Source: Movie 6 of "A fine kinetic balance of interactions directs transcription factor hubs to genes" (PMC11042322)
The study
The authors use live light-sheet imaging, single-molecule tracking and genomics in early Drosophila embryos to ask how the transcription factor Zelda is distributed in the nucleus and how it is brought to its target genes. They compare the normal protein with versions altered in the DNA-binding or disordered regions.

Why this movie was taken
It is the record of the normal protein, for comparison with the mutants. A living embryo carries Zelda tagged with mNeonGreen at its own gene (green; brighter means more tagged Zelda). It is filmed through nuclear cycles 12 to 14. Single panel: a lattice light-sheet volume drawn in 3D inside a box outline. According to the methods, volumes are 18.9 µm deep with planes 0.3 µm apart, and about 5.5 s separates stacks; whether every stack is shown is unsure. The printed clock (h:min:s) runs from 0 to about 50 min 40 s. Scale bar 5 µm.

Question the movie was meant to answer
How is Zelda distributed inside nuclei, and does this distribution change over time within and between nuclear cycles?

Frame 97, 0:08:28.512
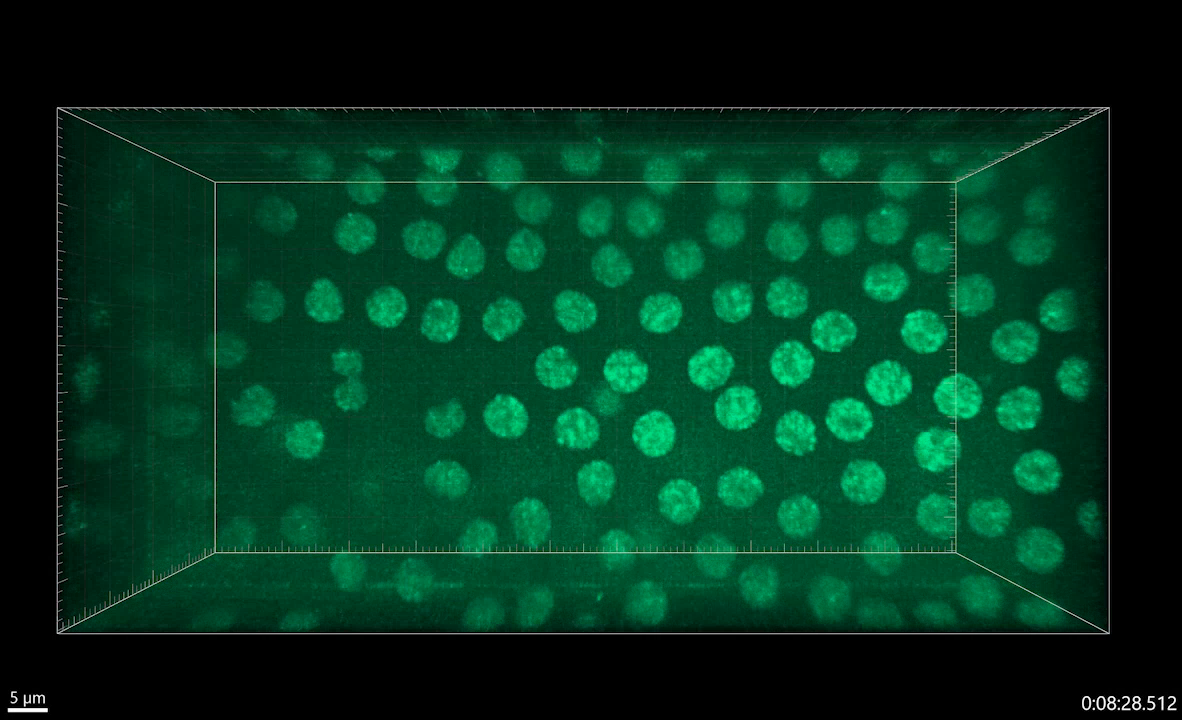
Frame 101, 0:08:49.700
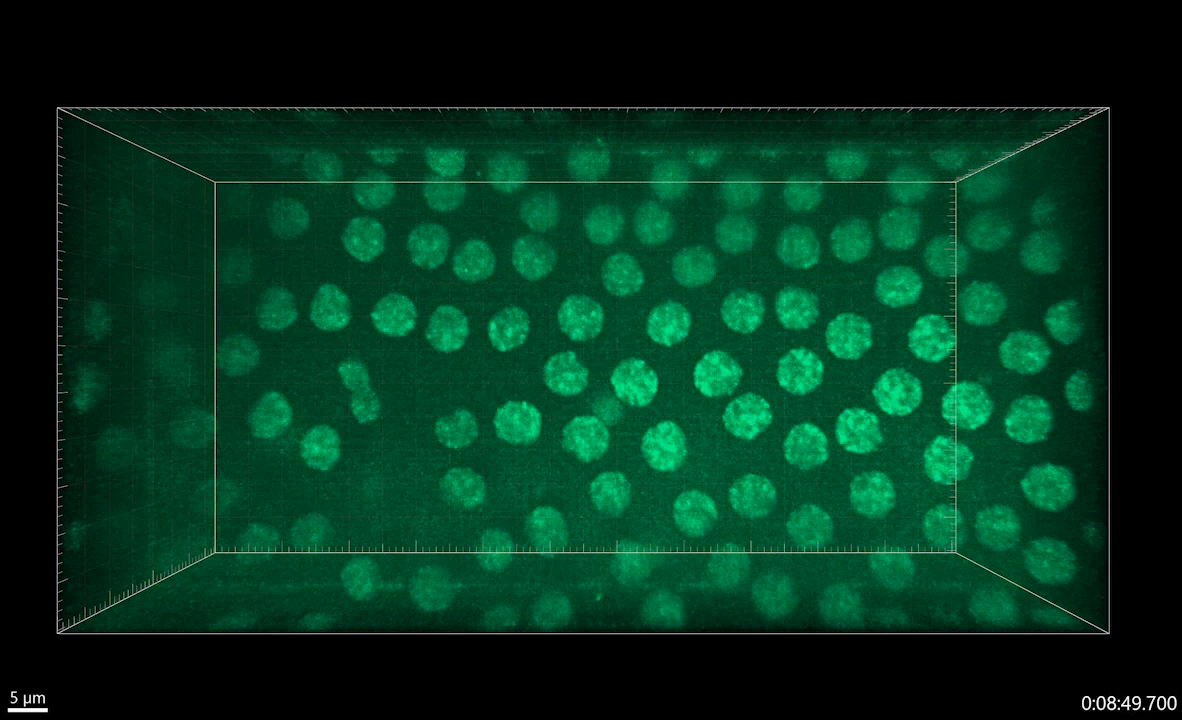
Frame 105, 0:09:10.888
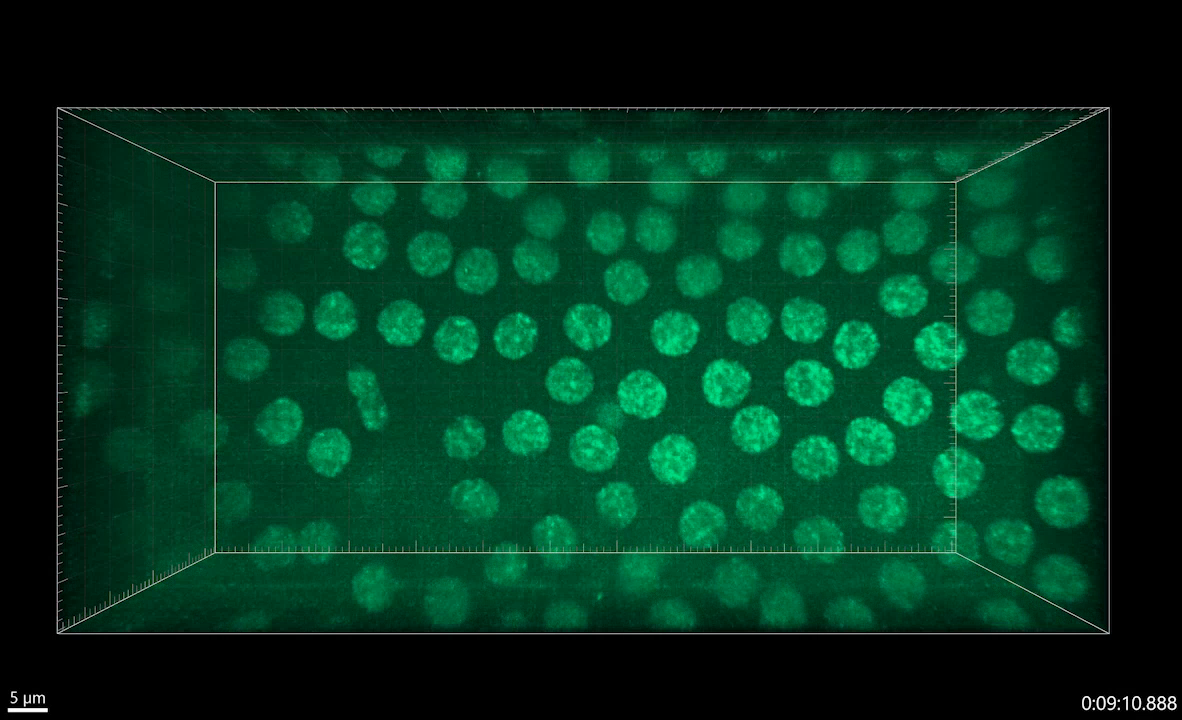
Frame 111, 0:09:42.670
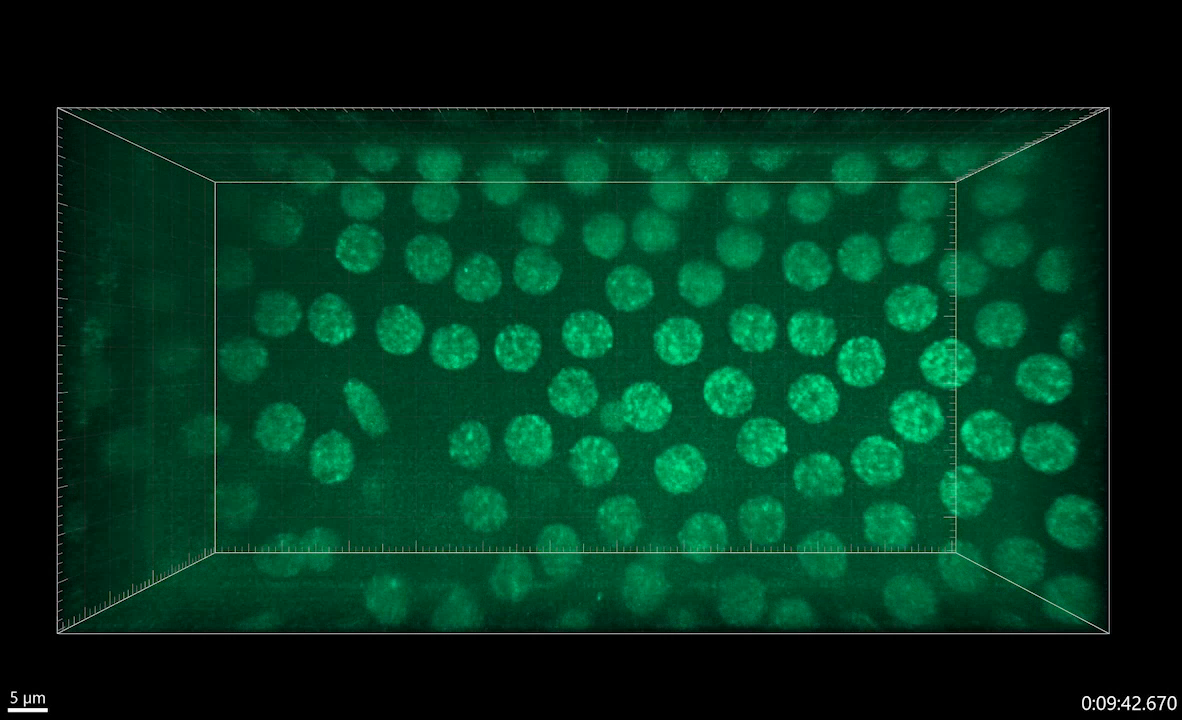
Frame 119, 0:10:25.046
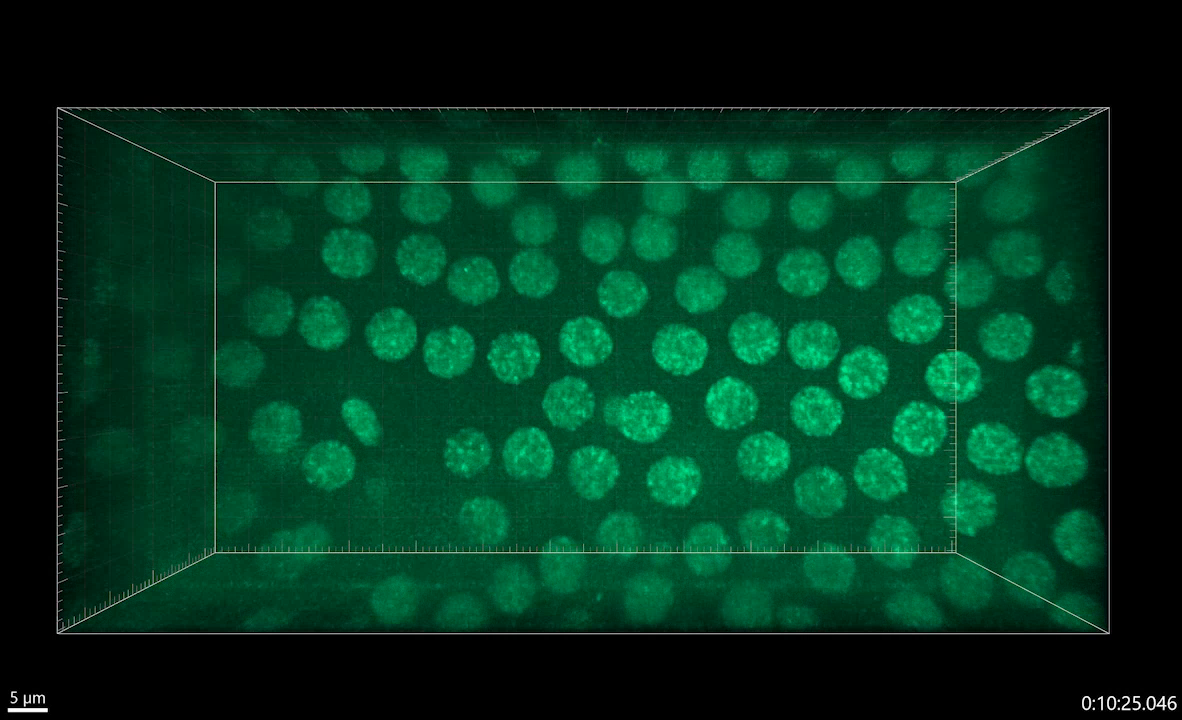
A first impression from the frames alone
Two young nuclei become one continuous Zelda-filled body, which shortens and brightens without widening. Seen: two small nuclei touch (8:28-8:49), form a dumbbell (9:10) and then a waistless spindle (9:42). By 11:39 this has become a small, bright, nearly round body, while neighbours only swell and dim. Relaxation of a spindle at constant volume should widen it, and doubled DNA should give a large nucleus; neither is seen. Inference: sisters that failed to separate or nuclei that collided, followed by active compaction with Zelda concentrated inside. Rotation toward the viewer is the main alternative. Most anaphase defects leave a persistent bridge, so apparent merging followed by shrinkage within about three minutes is unusual.

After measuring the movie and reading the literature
Two stunted nuclei appear to merge, then vanish
In one fly embryo, two late-forming, undersized nuclei appear to join into one small nucleus that does not grow with its neighbours, keeps its Zelda protein longer at the next division and then disappears, which fits the embryo's known way of removing faulty nuclei.

Fly embryos at this stage divide fast in a shared cytoplasm, and faulty nuclei are dropped into the interior. The question was whether two young nuclei merged and then actively compacted around Zelda. The deciding tests, the original volume and markers for DNA and envelope, are not available, so fusion, sisterhood and true shrinkage stay untested. This is one event in one embryo.

The sequence itself is real. Two nuclei at the edge of a sparse patch appear late and small, as the closest pair in the field. They touch, form a dumbbell, lose the waist and become a small round body within about three minutes. The long axis halves, from 73 to 35 px, while two of two followed neighbours grow.

The compaction claim is weak. Width rises 20-25% with one threshold but only about 10% with another, so neither relaxation nor turning towards the viewer can be excluded. Apparent volume falls about 35%, yet volume times mean signal falls about 20%. The brightening is mainly the same signal in a smaller outline. The half-maximum diameter is smaller than two coalescing spheres would give, which speaks for some shrinkage; perspective and unknown depth could also produce it. Lobe spacing hardly changes, 44 to 38-42 px, so the nuclei mostly grow into each other.

What follows is more telling. The body never swells like its neighbours. At the next mitosis it outlasts all five neighbour positions sampled, by about 1.5 minutes; at frame 282 it reads 46 against 4-7. The two readings use different statistics, but the delay exceeds that bias. By about frame 304 it is gone, and a gap remains in cycle 14. Edge sharpness gave no sign of sinking up to frame 169.

The whole sequence was found in none of four other movies, all mutant and only sampled. One of the four has an undersized nucleus with late protein loss, which was not seen to merge.

The source text, Figures 1 and 4 and supplement legends read do not mention it; supplement image panels were not opened. Fallout with gaps is well described. A live study found no wild-type collisions among 1015 nuclei, no interphase fusion and no sister failures, which makes the joining mildly interesting but also speaks against the sister reading. Sullivan 1993, unopened, is probably nearer.

Best reading, about 65%: poorly divided nuclei, joined, growth-arrested and eliminated, a new case of a known kind.

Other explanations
These overlap, so the figures do not sum to 100%.
1. Rod or two stacked nuclei turning end-on, as main cause of the shortening (about 25%). For: half-maximum width changes only 27.5 to 30.5 px; signal rises as the outline shortens; the body looks elongated again at 215-235. Against: Otsu width rises 20-25%; round state lasts minutes. Not testable in this view.
2. Unrelated nuclei colliding (about 25% for origin). For: a check paper found collisions between different mothers only; other close pairs exist (46 px). Against: both late and equally small, closest pair at first sight.
3. True active compaction (about 15%). For: apparent volume -35%; half-maximum diameter below the equal-volume prediction. Against: perspective and threshold may explain it; summed signal changes less.
4. Interior (yolk) nucleus rising into view (under 5%). Against: two bodies form during surface reformation, unlike the diffuse bodies persisting through mitosis 12.
5. Rendering or bleaching artefact (under 3%). Against: neighbours in the same frames behave normally.

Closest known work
Nearest opened: PMC4958276 (passages). Chk2-dependent nuclear fallout removes faulty nuclei and leaves gaps; live smc6 mutants show bridged nuclei eliminated with a gap; less in wild type. Same: loss and gap. Different: mutant, histone marker; no joining and rounding described in the passages read.
PMC5374399 (passages): in maternal-haploid embryos, chromosomes of different nuclei fuse at metaphase or anaphase into viable nuclei; 0 collisions in 1015 wild-type nuclei (3 embryos); interphase fusion 'never observed'. Different: joining here appears in early interphase and the product does not grow.
PMC3566930 (passages): MOF haploinsufficiency gives bridges and fallout; negligible in control; fixed images.
PMC3616919 (passages): not relevant to fusion.
PMC10153138 (abstract only): Bitesize prevents spindle collisions and fallout.
PMC275719 (Sullivan 1993, NOT opened; only a citation): from memory, products of delayed divisions fuse or are eliminated; a lead, likely the closest precedent.
Left as new: at most the apparent early-interphase joining and the delayed Zelda loss of such a nucleus, in one event.

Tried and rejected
Three-frame averaging could inflate the moving dumbbell, so it was repeated on single frames; the volume drop was similar. Threshold tracking failed after frame 172-190 because the body touches a neighbour (masks jump to 2100-3300 px2); those values are not used. Backtracking to the mother failed: Zelda leaves the chromosomes in mitosis 12. No absolute volumes are given because the view is in perspective. Automatic counting of merging pairs in other movies was not done. The edge-sharpness measure (0.13-0.17 throughout) showed no clear blur trend, so it gives no support for sinking during frames 97-169.

